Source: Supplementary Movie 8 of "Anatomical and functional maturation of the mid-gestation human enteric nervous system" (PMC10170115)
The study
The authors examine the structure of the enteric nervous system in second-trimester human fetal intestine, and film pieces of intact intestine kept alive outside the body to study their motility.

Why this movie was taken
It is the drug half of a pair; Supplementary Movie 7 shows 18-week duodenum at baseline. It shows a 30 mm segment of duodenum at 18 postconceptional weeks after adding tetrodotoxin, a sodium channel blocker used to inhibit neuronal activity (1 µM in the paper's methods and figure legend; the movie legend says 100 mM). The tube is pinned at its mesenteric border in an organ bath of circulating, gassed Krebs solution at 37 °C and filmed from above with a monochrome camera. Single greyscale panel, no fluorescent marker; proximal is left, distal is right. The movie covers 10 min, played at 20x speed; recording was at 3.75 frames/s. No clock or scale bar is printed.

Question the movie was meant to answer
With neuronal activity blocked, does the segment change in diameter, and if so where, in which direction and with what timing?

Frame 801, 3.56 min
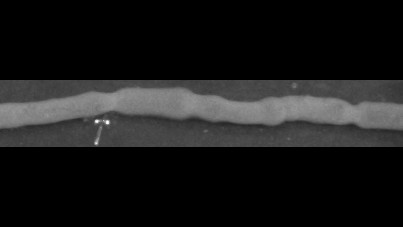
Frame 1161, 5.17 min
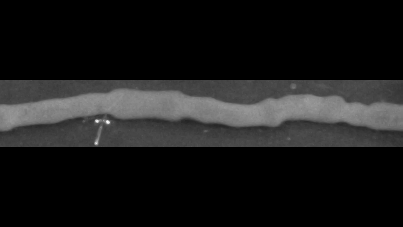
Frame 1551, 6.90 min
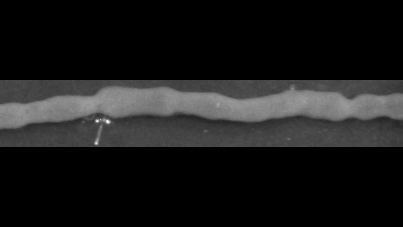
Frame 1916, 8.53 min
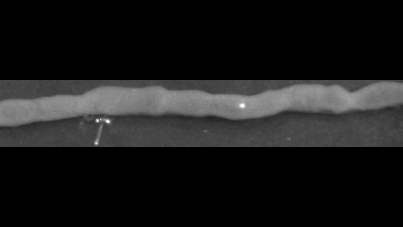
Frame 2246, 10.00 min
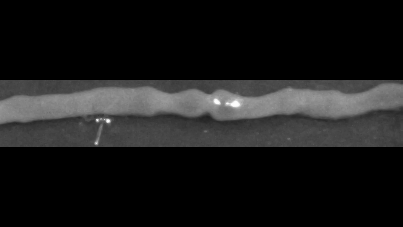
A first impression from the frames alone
The distal oscillator runs faster than the middle one, opposite to the mature aboral frequency gradient. From the notes' measurements: late in the movie the middle stretch cycles about every 9.7 s and the distal end about every 8.7 s, so the two slip in phase. Established knowledge: in mature small intestine slow-wave frequency steps down aborally, and human duodenum runs at about 11-12 per minute. Here, at about 6-7 per minute, the more distal wall is faster. Inference: either the proximal-to-distal gradient is not yet set at 18 weeks, or the difference reflects local tone, temperature or drug condition. A faster distal site would also favour oral travel wherever coupling lets it lead, which would fit the early oral trains.

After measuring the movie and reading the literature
Fetal gut stretches beat at different rates
In one nerve-blocked piece of 18-week human fetal duodenum, neighbouring stretches kept different contraction rates, slower in the middle than on either side, which is a patchwork rather than a simple reversal of the adult head-to-tail slowing.

Missing first: the same-tissue baseline could not be opened, and nobody cut the segment, measured coupling or logged local temperature. The cause is therefore untested.

The reader saw that late in this nerve-blocked 18-week duodenum the distal end contracts faster than the middle. Tracing both walls confirms it in this one segment, in two of two late windows. From 360 to 480 s the middle runs at 105.4 mHz and the distal zone at 119.0; from 480 to 590 s, 104.2 and 115.6. The ranges do not overlap, and the distal wall gains more than one cycle in each window. Counting troughs gives 9.58 s against about 8.5 s. Wall-to-wall width largely removes bending, brightness gives the same zones, and drift could explain about 2 of 12-14 mHz.

The bolder claim, a gradient opposite to the adult, does not hold. The proximal third, which the reader left out, is also faster than the middle in four of four windows. A band about 2 mm wide beside the ring is fastest of all, near 131 mHz, until it slows late. The segment is a patchwork of zones that slip past one another. Waves diverge near the ring, orally into the middle and aborally into the distal end, but the early oral waves in the proximal third keep their own rate, so the distal site does not drive them.

Other movies repeat this only in part. An undrugged 18-week jejunum has both ends faster in one of three windows; in its last window the distal end is slower. A 14-week duodenum under TTX has a faster distal end, with wide error. A 21-week duodenum under TTX is uniform within error. A 21-week baseline could not be tested (also 16, 18). I therefore claim nothing about 18-week gut in general.

The likeliest cause, by inference, is a chain of myogenic pacemakers with weak links and uneven natural rates. That kind of pattern is known: mouse intestine with gap junctions partly blocked, and a noisy oscillator model, show plateaus, high-frequency islands and reversing waves. Chick caecum has faster ends and a slower middle.

The source paper plots this phase in Fig. 2c but describes only constant bidirectional events, with one hand-measured rate per map. What remains new is a single human fetal example of known plateau behaviour. Thirty millimetres cannot test a whole-gut gradient.

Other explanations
1) Aboral gradient truly reversed at 18 weeks (about 4%). For: distal faster than middle here and in Movie 6. Against: proximal also faster than middle in 4 of 4 windows; rank correlation of rate with position in Movie 8 is -0.30, 0.23, 0.05 (bins not independent); Movie 2 ends with the distal part slower.
2) Gradient not yet set, local rates arbitrary (overlaps the best explanation; about 30% as a developmental statement). For: no consistent slope in the testable movies. Against: 30 mm cannot test a whole-gut gradient, adult duodenum normally sits on one plateau (established knowledge), and no mature human segment was filmed in this bath.
3) Ends faster because of cutting, pinning or stretch (about 15%). For: the shape in Movie 2's middle window. Against: the fastest band in Movie 8 is interior; the cut ends are outside the frame, so it cannot be tested.
4) Local tone or contraction strength sets the rate (about 10%). Movie 8: rho with width -0.10, 0.03, -0.14; with amplitude -0.21, -0.36, -0.23. Evidence for it elsewhere: width -0.48 in Movie 2.
5) Local bath temperature (about 5%). Never measured; a smooth thermal gradient would not easily give a fast band about 2 mm wide.
6) Drug effect (about 5%). Movie 2 shows unequal zones undrugged, but in jejunum and briefly; not testable in the same tissue.
7) Bending, drift, glare or frame repeats (<3%): checks.

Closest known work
Nearest: PMC4740389 (opened), Parsons & Huizinga 2016. Same: frequency plateaus, dislocations, 'high frequency islands' faster than both neighbours, V-waves and direction reversals, in mouse small intestine under carbenoxolone and in a model. Differs: mouse, gap-junction blocker. Left as new: only the human fetal example.
PMC7494877 (opened): frequency steps and dislocations in small intestine on a descending gradient.
PMC11903454 (opened): chick embryonic caecum, wave-origin rate high proximally and distally and low in the middle; fragments have latent rhythms and faster sites dominate. Different organ and species.
PMC8874353 (opened) and PMC5319669 (opened): chick embryo midgut, bidirectional waves and wave-origin zones.
PMC9465477 (opened): stochastic nucleation model.
PMC5775268 (opened): review of intestinal plateaus stepping down aborally.
Nine searches showed no paper mapping ripple rate along human fetal intestine; this covers open titles and abstracts only.

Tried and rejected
Movie 7 is not on the list. Folders other5 and other9 were decoded but not opened by me, so they are not counted. Tested bending, background motion, brightness, frame repeats, Doppler from drift, width and amplitude dependence; none explains the zones in Movie 8. Rejected: the distal site drives all early oral trains, because the proximal third's oral waves keep their own 114 mHz beyond a quiet domain and a slower middle. Withdrawn after the added test: that Movie 2 shows the same profile generally; it does so in one of three windows, and the last window is opposite. The earlier draft also counted eight searches; there were nine.

